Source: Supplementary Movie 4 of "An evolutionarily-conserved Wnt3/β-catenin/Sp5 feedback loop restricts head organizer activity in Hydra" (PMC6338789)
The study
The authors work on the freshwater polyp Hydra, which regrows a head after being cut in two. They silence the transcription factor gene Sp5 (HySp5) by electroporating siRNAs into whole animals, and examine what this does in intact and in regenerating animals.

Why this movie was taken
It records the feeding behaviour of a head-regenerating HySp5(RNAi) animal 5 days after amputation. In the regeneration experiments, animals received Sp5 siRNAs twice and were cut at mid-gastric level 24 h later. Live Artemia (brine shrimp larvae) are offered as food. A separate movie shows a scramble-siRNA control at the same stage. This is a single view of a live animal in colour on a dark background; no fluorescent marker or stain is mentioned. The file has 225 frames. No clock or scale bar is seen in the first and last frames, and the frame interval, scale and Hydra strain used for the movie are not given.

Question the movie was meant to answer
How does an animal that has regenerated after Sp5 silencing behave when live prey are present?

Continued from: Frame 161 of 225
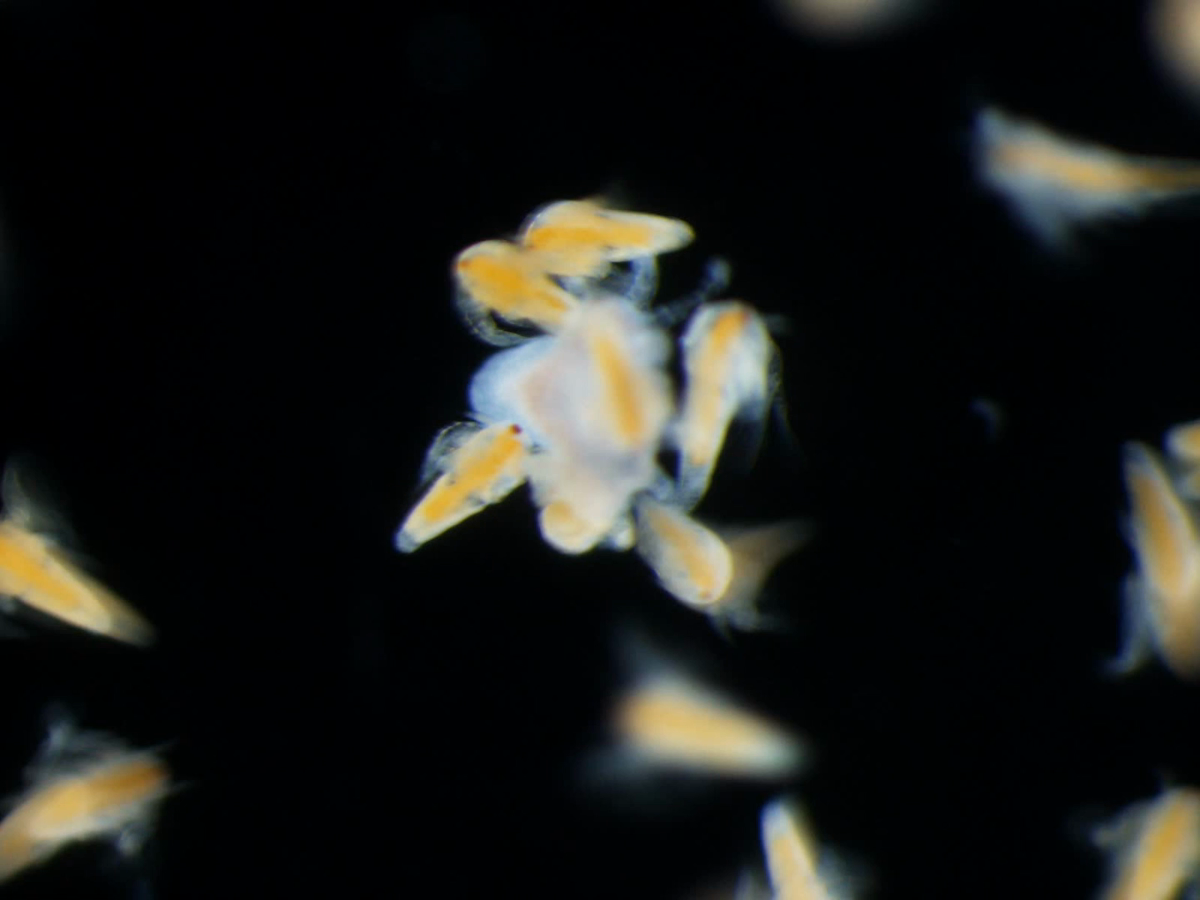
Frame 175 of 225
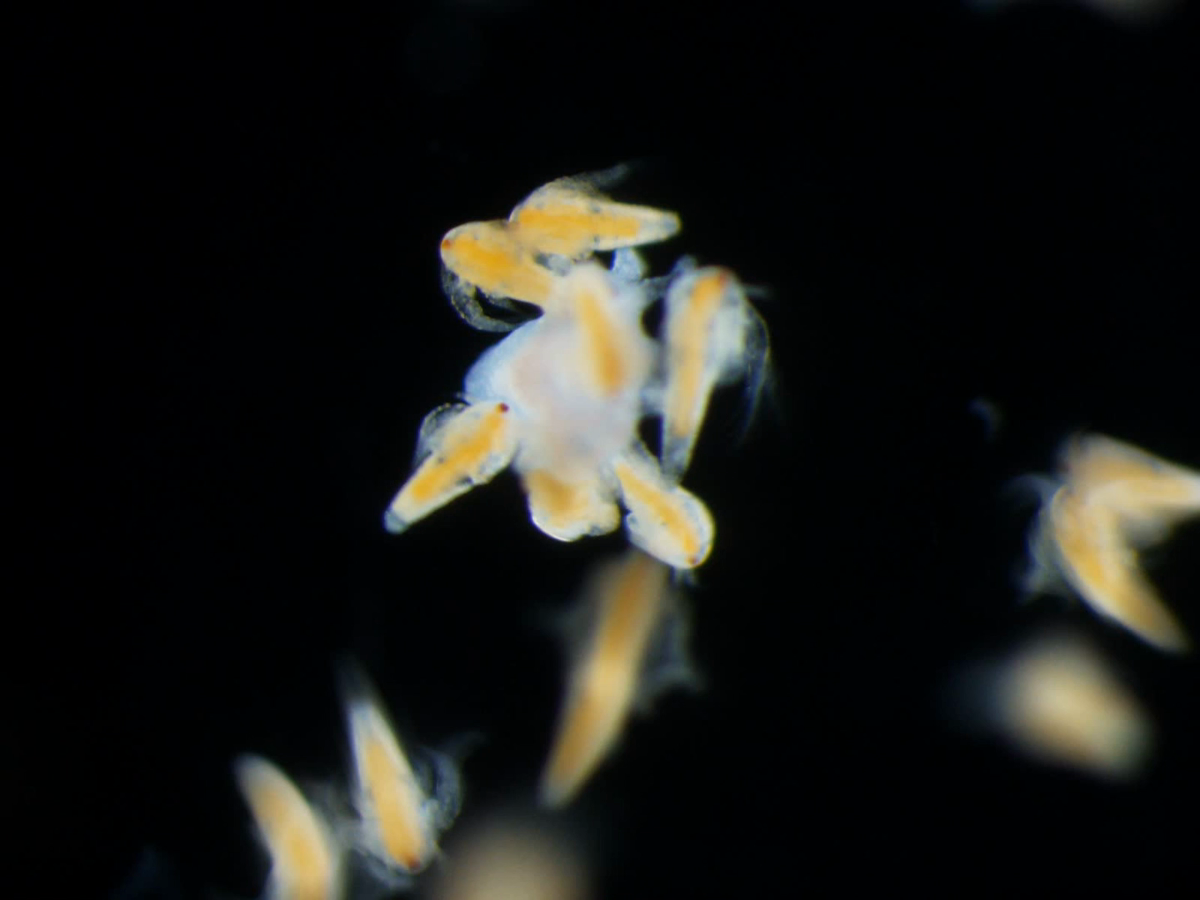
The Hydra has very probably caught the nauplius that backed into the long-tentacle corner. It was touching for only one frame last time, but its narrow rear now stays against the tissue through frame 175. Between frames 161 and 166 the rear also shifts closer to the body, and then holds there. Nematocyte tethering followed by shortening of a tentacle by its epithelial muscle cells would explain this, although a backward push by the prey could add to it. A blurred swimmer reaching its head at frame 175 is probably at another depth.

The polyp and all its catches, including the nauplius over the body, drift together by nearly a tenth of a nauplius length while free swimmers move independently, which supports real attachment. Several catches still beat their limbs.

At the long-tentacle corner, the slow inward creep of the first catch has stopped: its outer end keeps the same distance from the foot-like end throughout, and it now shows more of its yolk-coloured tissue rather than less. The prey or the tissue around it has probably shifted, which argues against steady ingestion. Holding prey works at many sites; swallowing is still not seen.

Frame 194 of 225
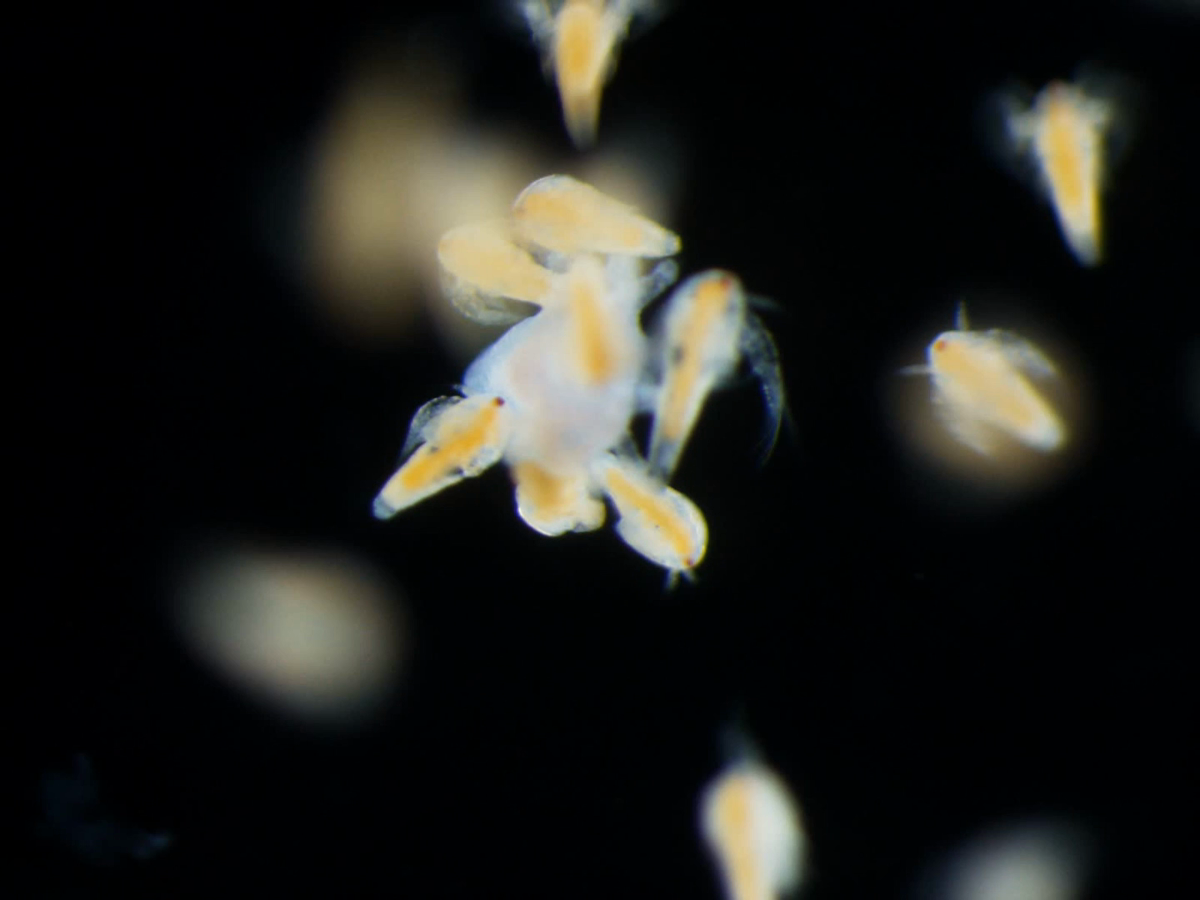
The Hydra keeps all its catches but adds none and swallows none, so it stays at the holding stage. The swimmer that reached the newest catch at frame 175 crosses that animal and the third catch, passes close to the prey above the short-tentacle corner and has left by frame 194. It probably swam above the tentacles, as I guessed, though nematocytes already spent or tentacles occupied by prey could also explain why it escaped.

The one small rearrangement is in the nauplius above the short-tentacle corner. Between frames 181 and 185 it tilts so that its rear lies nearer the polyp, then stays there, and its raised limbs are no longer visible. A shortening tentacle may have pulled it and toxin may be quieting it, but it could simply have rolled, perhaps jostled by the passing swimmer. The third catch still moves its long limbs while its rear remains tethered.

At the long-tentacle corner, the rounded end remains exposed, with no mouth rim to be seen.

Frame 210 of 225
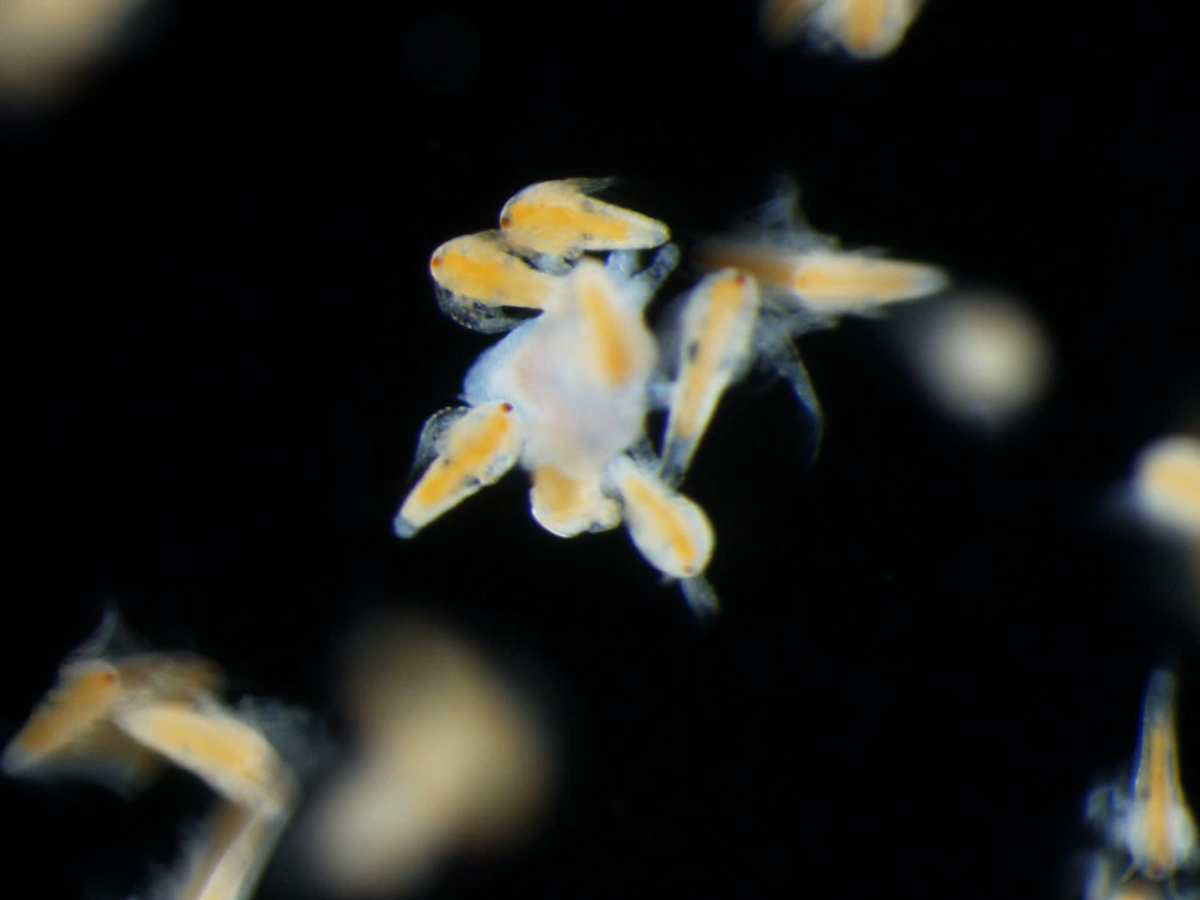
The Hydra keeps hold of every catch but still swallows none, and its hold withstands prey that are still struggling. The nauplius above the short-tentacle corner, which I thought toxin might be quieting, raises and moves its limbs again from frame 197 onward, so it is restrained rather than paralysed. The newest catch at the long-tentacle corner also extends its limbs, while its rear stays against the tissue. The polyp and its load rock slightly as one, as expected if the prey are tethered and pulling on a soft body.

A free swimmer approaches around frame 205 and reaches the third catch's head and limbs by frame 207, still overlapping them at frame 210. It is probably only tangled with or brushing that animal, since no tentacle is seen reaching it.

The rounded end at the long-tentacle corner remains as exposed as before, and the body keeps its squat shape. Without a visible mouth opening, the movie cannot tell whether ingestion is impaired, slow, or simply hidden behind the crowded prey.

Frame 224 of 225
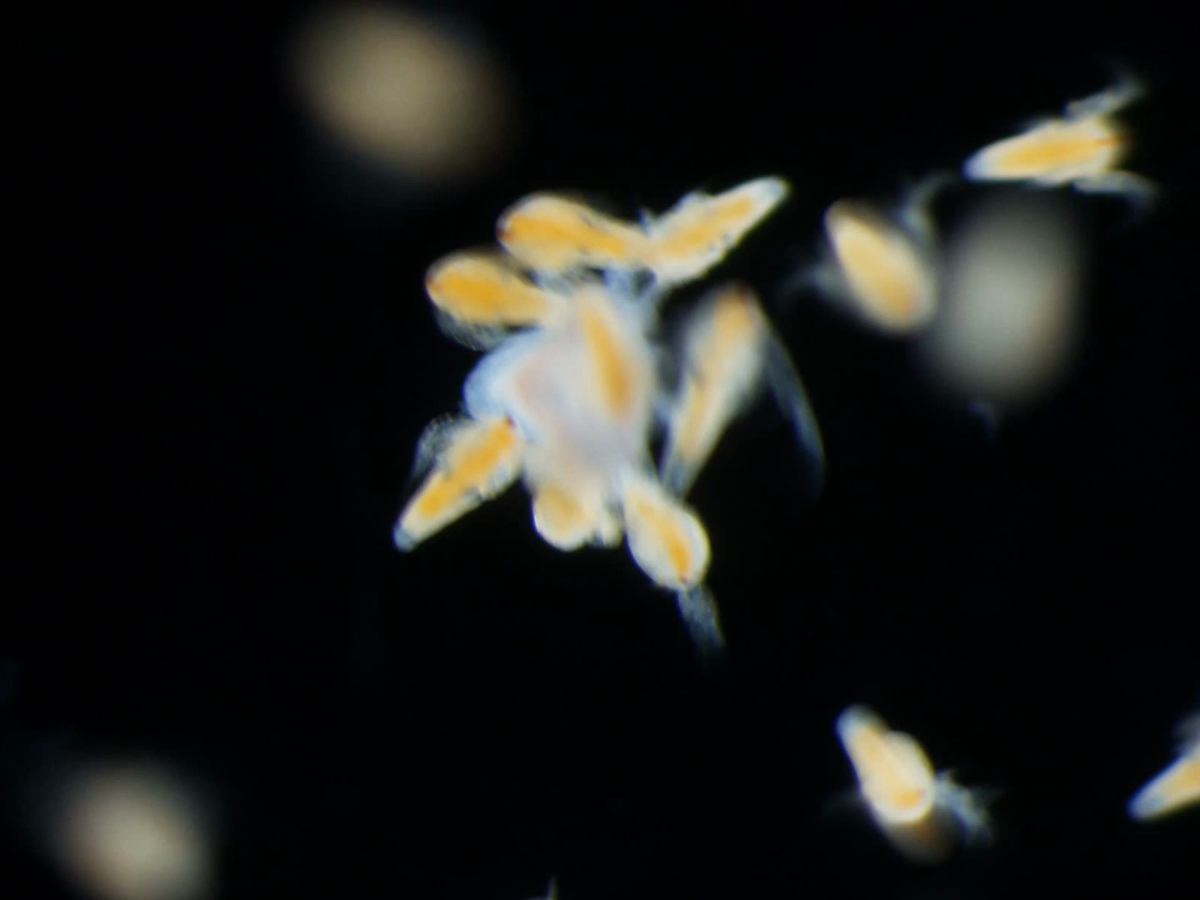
The Hydra probably makes one more capture as the movie ends, so its nematocytes still work with about seven prey aboard. The swimmer overlapping the third catch was not simply tangled there, as I suggested: it moves on by frame 215 to the free, knobbed tentacle near the short-tentacle corner. By frame 217 it has swung its rear outward while its head end stays by that tip, and it holds this pose through frame 224. Pivoting about the head fits nematocyte tethering, though it could be snagged on the neighbouring catch.

The third catch now trails its long antenna in one posture throughout, after beating strongly earlier, which suggests toxin or exhaustion is quieting it. The newest catch at the long-tentacle corner still flicks its limbs.

No prey is visibly drawn in, and the rounded end remains exposed. This regenerate clearly captures prey at many sites around its body, but the movie demonstrates neither a mouth opening nor swallowing. Only the control could show whether that is abnormal.

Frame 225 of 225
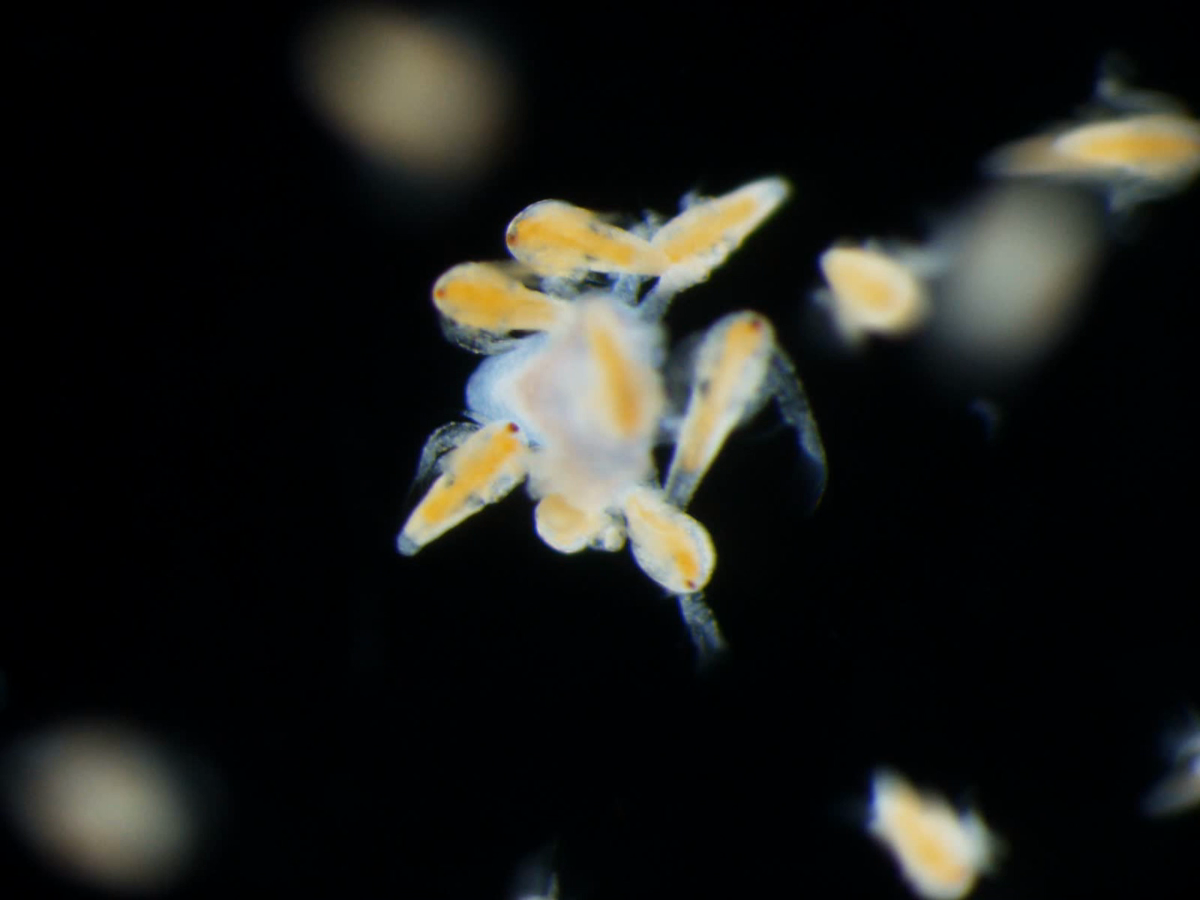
The Hydra ends the movie still holding all its prey, with no new capture and no swallowing. From frame 224 to 225 the polyp and its roughly eight nauplii shift very slightly together, while nearby free swimmers turn and move independently. That shared motion is what tethering by nematocytes would produce.

The last catch keeps its outward pose, and in sharper focus pale, tentacle-like tissue runs from the polyp to where its head end meets the neighbouring prey. This modestly favours a tentacle holding it over simple snagging, though the contact itself is hidden. The third catch keeps its trailing antenna in the same posture, but one frame adds little to the idea that it is subdued.

The rounded end at the long-tentacle corner remains exposed. Capture is therefore well supported in this regenerate; whether its probable extra heads have working mouths remains open, and any effect of Sp5 silencing on feeding needs the control.

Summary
This Hydra regenerate catches prey at many sites, using nematocyte-armed tentacles that probably surround more than one head. At frame 1 it carries about a dozen short tentacles around and between two projecting corners, plus two short stubs on the flank. It does not pursue prey: nauplii swim into it, and those that stay pivot about a fixed part or drift with the polyp, as expected if discharged nematocytes tether them. The long-tentacle corner gains prey from frame 34 and the opposite corner from about frame 43. Both catches come closer to the body by frames 64–73, probably through contraction of epithelial muscle cells, with one flanking tentacle hooking inward. The outer end of the first catch then keeps creeping inward, by about a quarter of a nauplius length in all between frames 66 and 153, and stops. Later catches appear at the flank (from about frame 87), the central tentacles (93–116), over the body (110–129), beside the short-tentacle corner (137–153), at the long-tentacle corner (161–175) and near the short-tentacle corner (215–217). About eight nauplii remain at frame 225. Several still beat their limbs, so holding does not require paralysis. No mouth opening or completed swallowing is visible.

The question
The movie answers this partly. The regenerated animal behaves as a working ambush predator: it captures live prey at both projecting corners and between them, keeps it, and probably draws some inward. Frames 39–73 show the first captures and the clearest tentacle response; frames 161 and 225 show the accumulated catch. Frame 1, before feeding, best supports extra head structures, although no second mouth is resolved; other work reports that Sp5 knock-down animals regenerate multiple heads [PMC11201823]. The scramble-siRNA regenerate in Supplementary Movie 3 has one head with about six tentacles, several longer than its body. It also gathers prey until more than a dozen crowd its head, and also shows no visible swallowing. The silenced animal therefore differs in where it catches prey, all around a many-tentacled body, rather than in whether it can. With one animal per movie and no time scale, capture rates cannot be compared. Complete feeding is not shown: the first catch's rounded end is still exposed at frame 225.

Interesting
First, tentacles bend beside held prey while others stay outstretched, even with two sites occupied (frames 66–104). Feeding control may be local, perhaps with separate nerve circuits for each head. Confidence is moderate for the pattern, low for the cause. Applying glutathione to one corner, then to the whole animal, during neural calcium imaging would test this.

Second, the catch grows to about eight without visible swallowing, while one catch creeps inward and then stalls. Because the control also piles up prey without visible swallowing, the pile-up alone is no sign of a defect; ingestion may simply be slower than the filming or hidden by crowded prey. Confidence is high for the accumulation, very low for any defect. Longer side-view filming of controls and silenced animals, with labelled prey, would show how many mouths open and swallow.

Third, a nauplius stays by the body flank from about frame 87, with its head over the two short stubs seen there at frame 1. These may be ectopic tentacles outside the main apical region, already able to catch prey. Body-wall nematocytes are an alternative: in the control a nauplius also lingers beside the foot end late in the movie. Confidence is moderate for the position, low for the structure. Staining for tentacle battery cells, with side views, would distinguish them.

